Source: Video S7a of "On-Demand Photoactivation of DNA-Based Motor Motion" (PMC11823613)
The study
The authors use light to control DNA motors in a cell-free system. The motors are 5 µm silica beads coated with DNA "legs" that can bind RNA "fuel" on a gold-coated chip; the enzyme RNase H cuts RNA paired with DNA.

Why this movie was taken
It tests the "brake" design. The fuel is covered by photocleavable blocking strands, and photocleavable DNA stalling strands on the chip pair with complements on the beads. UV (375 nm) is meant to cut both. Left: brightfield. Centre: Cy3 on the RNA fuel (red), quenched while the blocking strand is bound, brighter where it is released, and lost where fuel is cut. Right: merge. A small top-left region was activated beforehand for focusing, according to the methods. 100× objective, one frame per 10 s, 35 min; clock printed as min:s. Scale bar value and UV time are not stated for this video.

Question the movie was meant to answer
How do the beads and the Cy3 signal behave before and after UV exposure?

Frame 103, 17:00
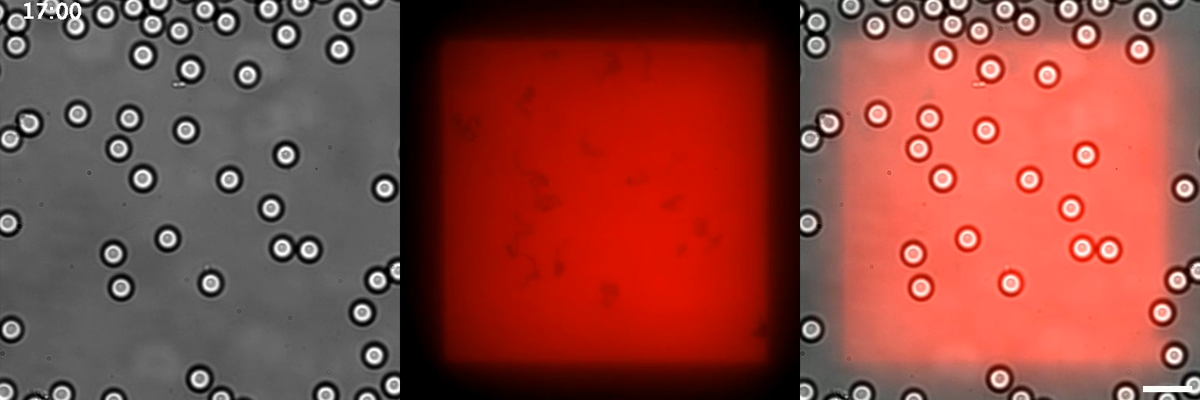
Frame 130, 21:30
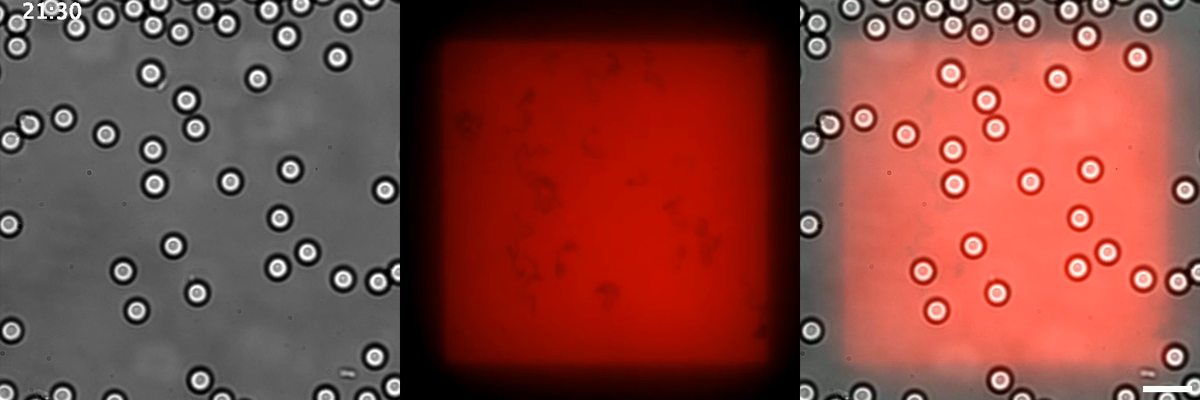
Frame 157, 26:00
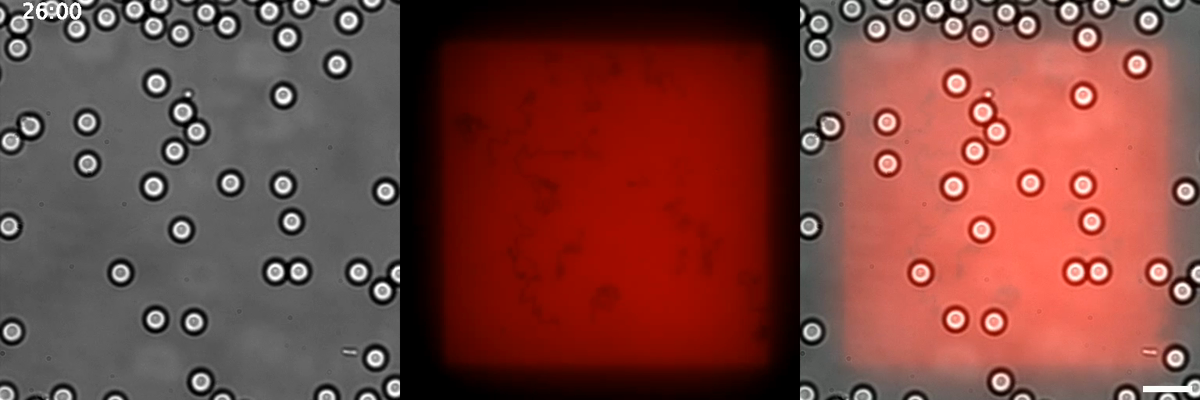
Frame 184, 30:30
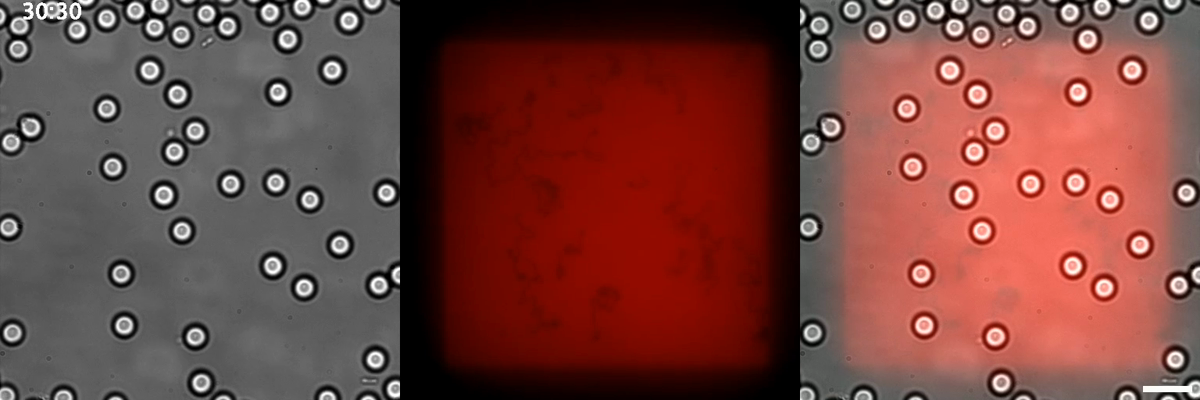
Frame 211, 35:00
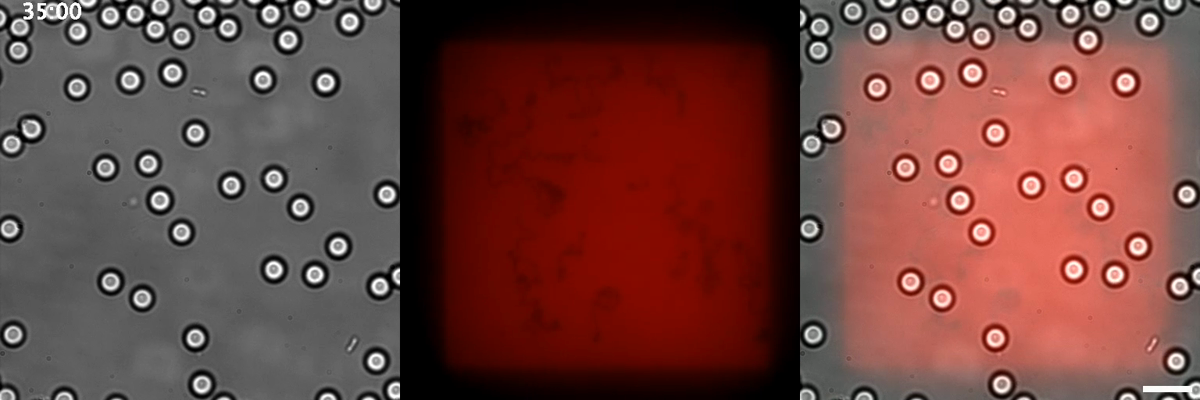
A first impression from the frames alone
A straight-running motor halts where its track meets another motor's older depleted track, then leaves back the way it came. Seen: this bead rolls nearly straight inward from about 20:00 to 24:00-25:00 and leaves a thin Cy3-poor line. The line ends at the older hook-shaped mark made by the upper central bead. The bead then parks for about six minutes beside that bead, and after about 31:00 moves back outward on a line slightly offset from its own track. Inference: one motor's spent fuel may act as a wall for another, so motors could communicate indirectly through tracks. The neighbouring bead is close to contact at the stopping point, so steric blocking is a serious alternative.

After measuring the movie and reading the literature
Rolling motor pauses short of another's trail
One DNA-powered bead rolled toward another bead's used-up fuel trail, stopped about 1.6 µm short of it without touching the other bead, stayed still for several minutes and rolled back; across three movies such pauses were not more common near other beads' trails (13 of 84, about 14 expected).

These 5 µm beads roll by binding RNA fuel on the chip while RNase H cuts it, so each leaves a dark Cy3 track. The first reader saw one bead roll inward, stop where its line met another bead's older hook-shaped mark, and go back, and proposed that spent fuel acts as a wall between motors.

The event is real, once, in one motor. After drift correction it travels inward in frames 122-146, hovers, and is fixed in frames 161-191, as still as unactivated beads. It then rolls back 0.4-1.2 µm beside its inbound line.

The key detail is wrong. The motor stopped about 1.6 µm from the nearest point the other bead had visited, and Cy3 between the two marks returns almost to background. The stated motor footprint is about 300 nm. It did not touch its neighbour either: centres 27-29 px apart, against 22-24 px for touching beads.

Do motors stop at other motors' tracks in general? Not more than chance: 13 of 84 parks in three movies began within 10 px of another's track, with 13.9 expected, and 3 of 84 within 7 px, with 8.4 expected. Parking is ordinary, taking 16-42% of motor time, and several motors park for minutes far from any other track. Against this, S7a alone has 3 of 11 against 1.0 expected (p=0.07), and 4 of its 14 longer parks are near another's track.

A second question, whether motors turn rather than cross, came out differently. True crossings were 16 in 120 approaches against 38 with virtual tracks, fewer in all three movies. That would fit avoidance of spent fuel. But beads also exclude one another, and a track's owner is often close. With no bead within 27 px, crossings were 3 of 27 against 4.5 expected, and at 32 px 1 of 15 against 2.2. These movies cannot decide it. Crossing is possible: motor 24 crossed motor 22's older track, while motor 15 approached the same track, with no bead near, and turned away.

The best reading is an ordinary stall of a multivalent motor, followed by a turn. That cause is inferred. The source paper reports U-turns and stalls on patterned tracks, and the closest paper describes long immotile dwells in a protein burnt-bridge motor and notes them for DNA motors. What would be new, turning at another motor's track, needs sparse motors, many bead-free encounters and faster imaging.

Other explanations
1. Spent fuel as a wall that stopped this motor, about 7%.
For: motors truly cross others' old tracks less than virtual ones, 16 of 120 approaches vs 38 expected (S7a 1 of 10, S7b 1 of 30, S3 14 of 80; z=-4.3, events not independent). But a track's owner is often still beside it. With no bead within 27 px the count is 3 of 27 vs 4.5 (z=-0.8); within 32 px, 1 of 15 vs 2.2 (z=-0.9). So undecided.
Against: unspent fuel in the gap; no excess of parking; crossing does happen, e.g. motor 24 over motor 22's older track. Motor 15 came within 3 px of motor 22's track with no bead within 45 px and turned away, which fits turning, not minutes of stillness.

2. Hard contact with bead 19, about 4%. Against: separation 27-29 px, contact 22-24 px.

3. Bead 19 acting without contact (trapped particle, local enzyme), about 8%. A speck touched bead 22 at frame 181 and was gone by 185, before departure at 191-193. Not excluded.

4. Surface defect or uncut stalling strands, about 6% as a separate cause. Not testable here.

5. Artefact (drift, repeated frames): rejected.

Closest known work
Nearest: PMC10891099 (opened), the protein Lawnmower burnt-bridge motor. Same: bursts with long immotile dwells, bias to unvisited substrate, dwells attributed to high polyvalency and to previously visited regions; it states that DNA motors dwell too. Differs: peptide fuel; own tracks, not another motor's. Left as new: only the encounter with another motor's track, which is not established here.

PMC9214524 (opened), droplets reflected or caged by each other's chemical trails, scored per collision. Same: trail-mediated interaction between agents. Differs: diffusing repellent, not spent surface fuel.

PMC11823613 (source, opened): U-turns and stalls on patterned tracks; no encounter analysis.

PMC9228586 (not opened; abstract from search only): theory of polyvalent burnt-bridge motors.

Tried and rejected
- Contact with the parked neighbour: rejected by distances.
- Misregistration making a false gap: best Cy3-brightfield offset is (0,1) px over 19 motors.
- Floating speck as cause of release: wrong timing.
- My earlier count of 'crossings' used closeness (within 2 px; 42 of 134, about 0.40 for virtual, p=0.02). Replaced by true path intersections, which show a larger deficit. One case I first called entry (motor 15 onto 22's track) is a near approach and turn.
- The stop detector does pick out the reported event (motor 22, track 19, frame 146).
- Limits: 27 bead-clear approaches at most; motors contribute several events; drift in the other movies comes from Cy3 marks (checked on S7a: 2.1, 5.6 px vs 3.0, 6.8 px from beads).

